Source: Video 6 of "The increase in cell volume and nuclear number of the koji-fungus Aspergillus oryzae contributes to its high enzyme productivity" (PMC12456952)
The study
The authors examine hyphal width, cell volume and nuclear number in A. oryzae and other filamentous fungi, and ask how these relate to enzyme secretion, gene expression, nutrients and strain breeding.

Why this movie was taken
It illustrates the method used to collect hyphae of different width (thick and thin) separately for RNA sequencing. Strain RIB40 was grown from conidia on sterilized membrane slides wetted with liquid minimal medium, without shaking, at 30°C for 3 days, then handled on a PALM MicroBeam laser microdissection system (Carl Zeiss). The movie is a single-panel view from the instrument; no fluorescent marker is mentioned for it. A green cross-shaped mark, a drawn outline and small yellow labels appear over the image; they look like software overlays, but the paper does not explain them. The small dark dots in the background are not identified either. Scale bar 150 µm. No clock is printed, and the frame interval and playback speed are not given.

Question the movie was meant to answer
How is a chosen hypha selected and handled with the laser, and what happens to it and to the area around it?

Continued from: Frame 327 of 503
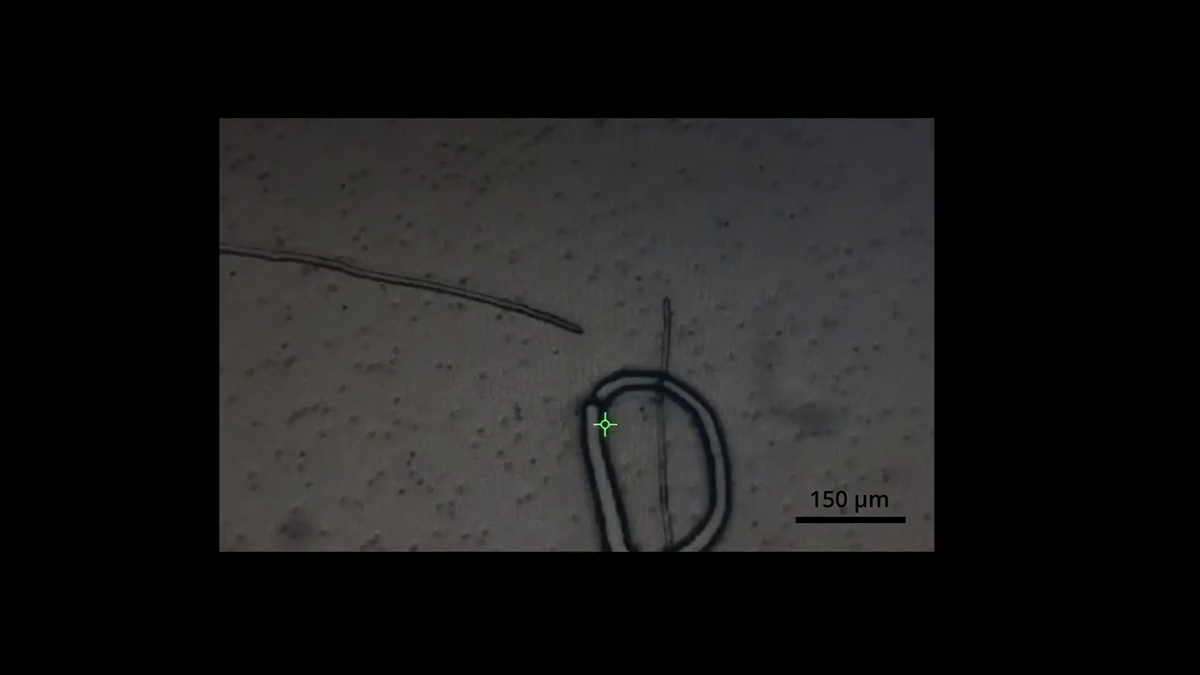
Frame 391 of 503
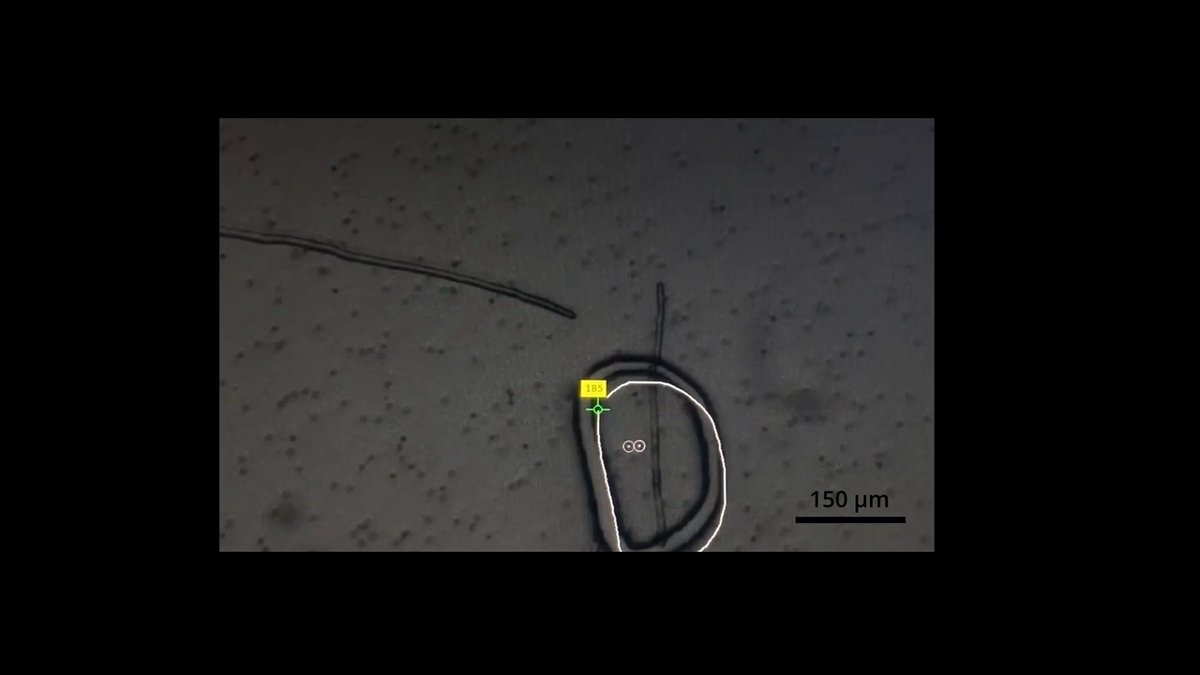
The isolated stretch of hypha stays held in its loop, with no new cut and no sign of collapse. Its two walls and dark band persist, and the detached apex is still about 100 µm long. The hyphae and track shift together, so this is movement of the view. The membrane is probably still holding the piece flat, though the label now covers the narrow bridge. Shape alone cannot show viability: the rigid wall can keep a tube looking intact after turgor and cytoplasm are lost.

The lower end of the piece comes into view meeting the inner edge of the track, about 230 µm from the outer crossing, which supports a cut on the mat side. The dark strip across the outer crossing remains ambiguous.

The returning outline lies about 20–25 µm off the track. It still crosses the hypha where it was drawn, about 140 µm behind the tip, so it is the cut that landed to one side of the plan, toward the apex, probably through an aiming offset between the beam and the drawing. The sample is therefore shifted along the hypha by the same amount, and only a margin wider than the hypha kept the cut off its side walls. A ring-shaped pointer, doubled by blended video frames, rests inside the loop beside the hypha, perhaps choosing a lifting point.

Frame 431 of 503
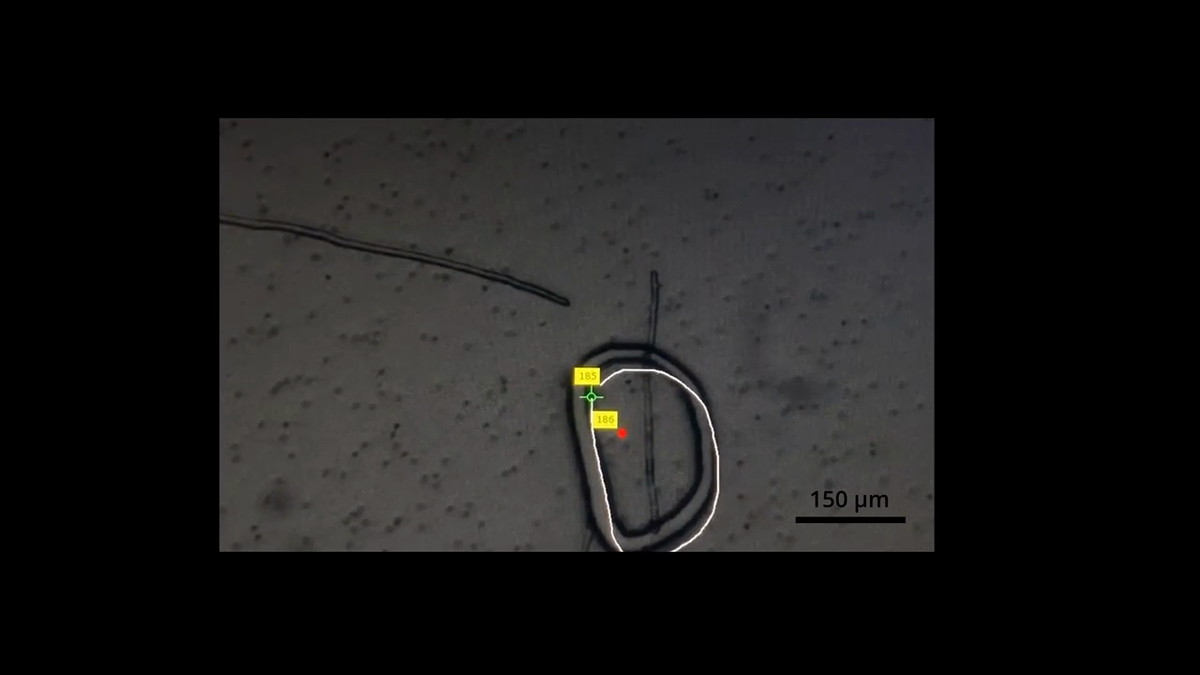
The isolated stretch of hypha is unchanged and still held in its loop of membrane, while a point is chosen that will probably be used to lift it out. The ring-shaped pointer leaves and a dot labelled 186 appears early on where it had rested, on bare membrane about 30–35 µm from the hyphal wall. In laser catapulting, which this type of instrument can do (PMC10285015), a pulse below the specimen propels it into a collector; aiming beside the hypha would spare its RNA from direct damage. If the pulse is displaced as the cut was, it would land farther still from the wall.

The piece, the detached apex and the other hypha shift together, so only the view moves. No fresh wound, collapse or tip growth is visible, and the dark strip at the outer crossing remains. A faint structure enters view against the track's outer edge on the mat side, probably the neighbour's tip, so slight injury there remains possible.

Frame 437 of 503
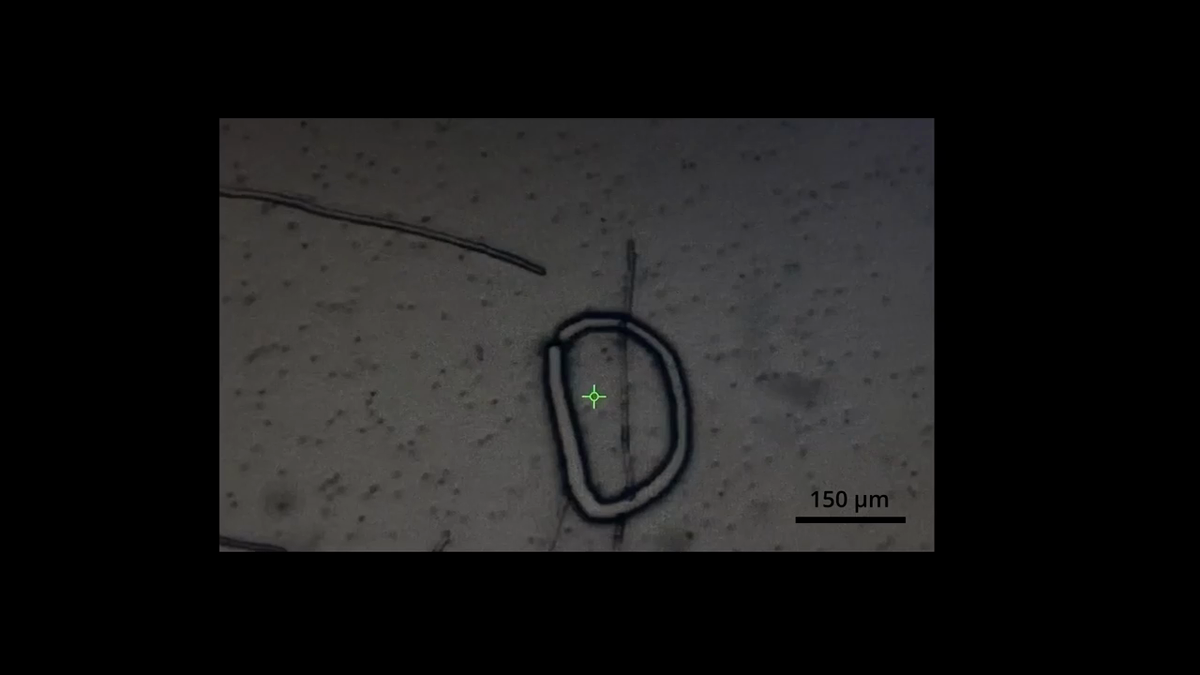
The isolated stretch of hypha has probably been brought into position for lifting, but it is still attached and unharmed by any new pulse. The outline and dot disappear, then the specimen shifts in one step until the fixed cross lies inside the loop, on bare membrane about 35 µm from the hyphal wall and within about 10 µm of the chosen point. A pulse there would push on the membrane rather than the hypha, which should help preserve its RNA.

With the label gone, the narrow membrane bridge reappears between the two track ends, still holding the piece between its stumps. The cut membrane carrying the hypha has settled about 6 µm toward the apex and turned by one or two degrees, so the track is narrow at the outer crossing and wide on the mat side. The whole mat-side crossing is now visible: the hypha ends at the track's inner edge and its stump resumes outside, with no clear line between. Severing is therefore better supported here than at the outer crossing, where the dark strip persists. The neighbour's tip reaches the track's outer edge but does not appear inside the loop. Its position before cutting falls on that edge too, so at most a few micrometres were lost and any contamination is probably slight.

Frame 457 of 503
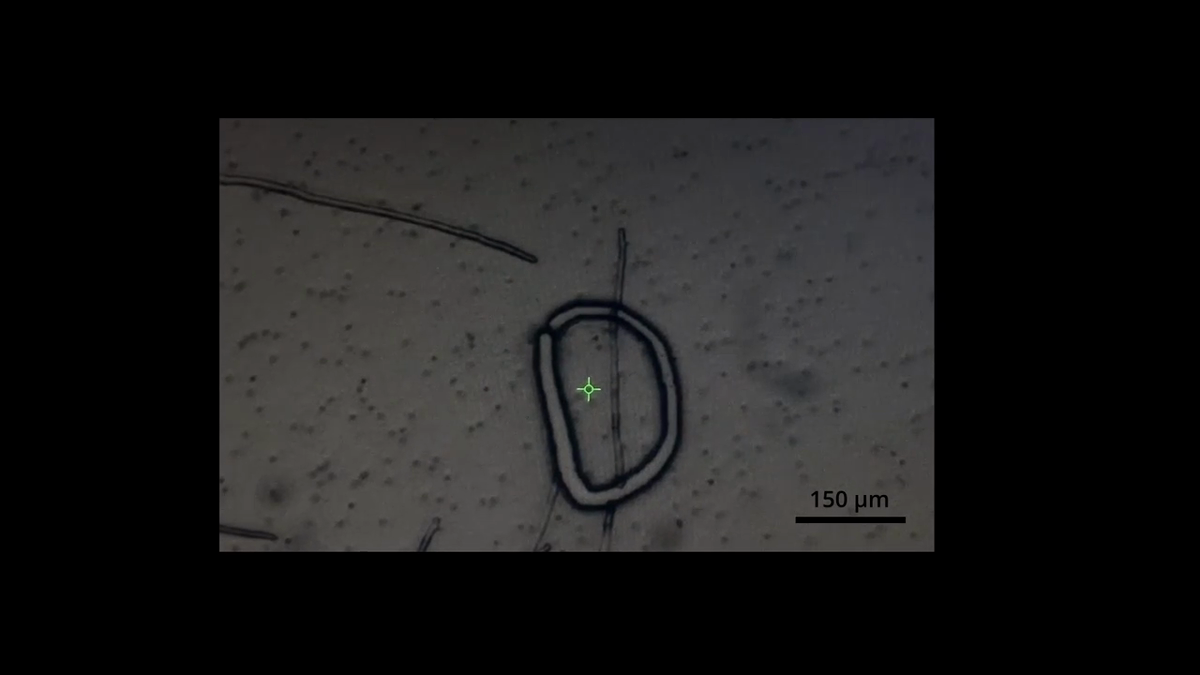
The isolated stretch of hypha waits on its membrane, with no lifting pulse or further damage visible. A last small adjustment brings the cross onto the chosen point, about 30 µm from the hyphal wall, and it stays there; hyphae, track and cross then drift together, so the recorded view is moving rather than the tissue. The narrow bridge still holds the piece between its stumps.

In slightly sharper focus the hypha's two walls and dark bands stand out more clearly, with the bands in the same places. Wall contrast is back to about its value before cutting in both the piece and the apex, as it is in the uncut hypha beside them. Fixed bands still favour septa or settled contents, and the steady width argues against wall collapse, though turgor and RNA state remain invisible. A small dark wedge marks the piece's mat-side end at the track's inner edge. It sits where the hypha carried its small side bump, so it is probably that bump at the cut margin rather than a burn. If the bump is a young branch, the sample includes its base. The dark strip at the outer crossing persists, so a residual attachment there is still possible. The detached apex and the other tips have not lengthened.

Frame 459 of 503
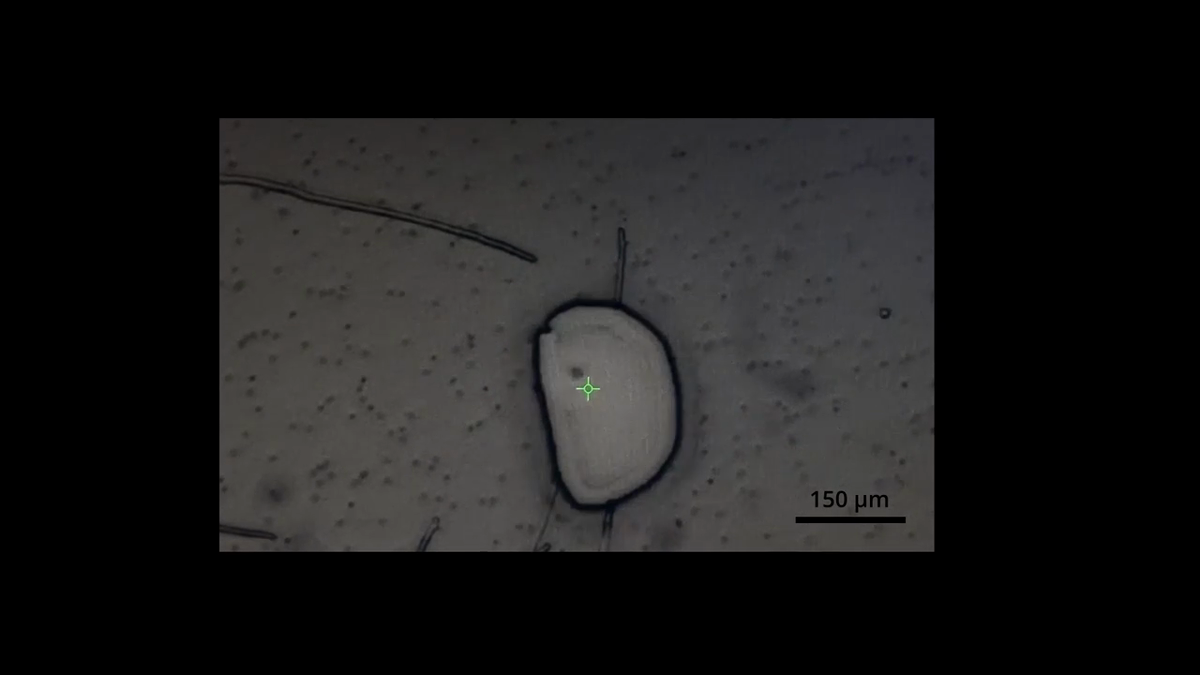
The isolated stretch of hypha has left the specimen, carried away with its membrane and leaving a hole about 265 µm long. It goes within two frames. The faint hypha still visible midway is probably two video frames blended together, not a tube dissolving. Such a sudden loss fits a catapulting pulse beside the hypha that tore the narrow bridge, where a small notch remains. A dark spot appears in the hole at the same moment, on what had been bare membrane about 45 µm from the hyphal wall. It lies about 25 µm from the cross, displaced much as the cut was from the drawing, so it is probably where the pulse struck, clear of the sampled cells. No flash or arrival in the collector is seen, so recovery and RNA quality remain unproven.

The hole holds none of the background dots, so those dots lie on or in the membrane; a faint contour along the old inner edge of the track remains, perhaps a mark or residue beneath. The roughly 100 µm apex and the mat-side stump stay in place and now end at the hole's rim. Any residue joining the piece across the outer crossing therefore gave way without dragging the apex. The neighbour's tip also stays outside the hole. The abrupt loss of the whole piece does not suggest the hypha burst. A small round body that appears nearly 300 µm away could be ejected debris or a droplet, but its origin is unclear.

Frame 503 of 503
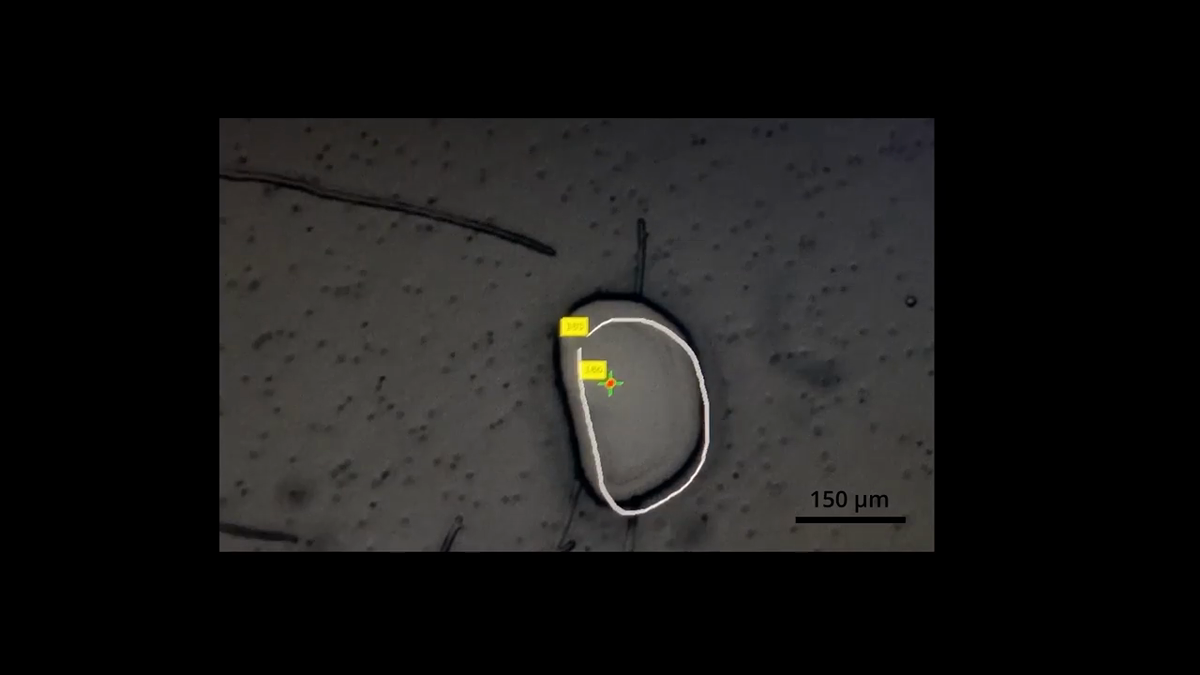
The remaining hyphae do not visibly change after the sample leaves. The detached apex is still about 100 µm long, the mat-side stump still ends at the hole's rim, and the other hypha's tip holds its distance, with no new collapse or growth. Injury visible at this scale is therefore confined to the cut ends. In *A. niger*, apical compartments often keep growing after the compartment behind them is cut, helped by Woronin-body plugging (PMC5519613). Here the cut may lie within the apical compartment itself, where no septum could protect the tip, and the recording is probably too short to show either regrowth or death.

When the overlays return, dot 186 coincides with the cross, inside the hole and on what had been bare membrane beside the hypha. The dark spot stays in the hole until its label covers it, about 25 µm from the dot and farther from the hypha's former place. This supports a lifting pulse that spared the sampled cells a direct hit. The outline is again offset from the cut by about 25 µm, as expected if the beam lands beside its aim. The small round body keeps its place relative to the hyphae, so it probably settled on the specimen; its origin remains unknown. Collection and RNA quality are not shown.

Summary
*A. oryzae* grows as walled, septate hyphae whose compartments can exchange cytoplasm, so sampling one width class requires physically isolating part of a hypha. The movie has no clock, so times are frame numbers. An intact hypha, roughly 10–15 µm across, was outlined well clear of its walls (frames 65–129). Its rounded free end, probably the apex, lay about 140 µm outside the outline (161). The laser began on bare membrane (by 199), crossed the hypha on the apex side (by 263), then on the mat side (by 297), and stopped with a narrow membrane bridge uncut (327). The cut landed about 25 µm from the drawn line, toward the apex. The hypha's fading reversed, so it was optical rather than lysis; before lifting, wall contrast was back to about its earlier value. The isolated piece shifted only about 5 µm on its membrane and kept its walls and dark bands until it left abruptly (457–459). The cut-off apex, about 100 µm long, and the mat-side stump remained at the hole's rim, without visible collapse or growth to the end (503). Turgor, septal plugging and RNA state were not visible.

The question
The movie answers this clearly for selection, cutting and removal, but only partly for the hypha's condition and not for collection. A hypha was chosen and outlined with wide margins (65–129). The laser cut the surrounding membrane and crossed the hypha twice (199–327); a dark strip left doubt about the outer crossing until the piece came away. A point on bare membrane beside it was marked (by 394) and brought to the cross (437–457). The piece then vanished within two frames (457–459), probably catapulted, although no flash or collector was seen. It left a hole about 265 µm long with a dark spot, probably where the pulse struck, about 45 µm from where the hyphal wall had been. Adjacent stumps and the other hyphae stayed in place (503), but loss of a few micrometres of the neighbour's tip at the track cannot be excluded.

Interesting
1. The sample excludes the last 100 µm or so of the tip. Comparing widths from such pieces could miss transcripts concentrated near tips, or mix width with distance from the tip. The exclusion is clear here; its effect on RNA is a guess. For α-amylase it may be small, because that mRNA was found behind the tip rather than in it (PMC7536267). Sequencing matched apical and subapical pieces, or RNA FISH for other genes, would test it.

2. The detached apex keeps its outline after cutting (327–503). A rigid wall alone could do this. Septal plugging is a weaker explanation, because no dark band lies in the apex and the cut may have opened the apical compartment itself. In *A. niger*, 58% of wild-type but 17% of Δ*hexA* hyphae kept growing when the second compartment was cut (PMC5519613). Longer imaging with a viability dye and labelled septa, cutting before or behind the first septum in wild type and a Woronin-body mutant, would separate these. The same assay could ask how fast wound transcripts appear in pieces awaiting collection.

3. Dark bands about 145 and 280 µm behind the tip hold their places through outlining and cutting. They may be septa, giving compartment length and cut position relative to septa; fixed position supports this moderately, but settled contents are possible. Calcofluor white plus a nuclear marker would show septa and nuclei per compartment.

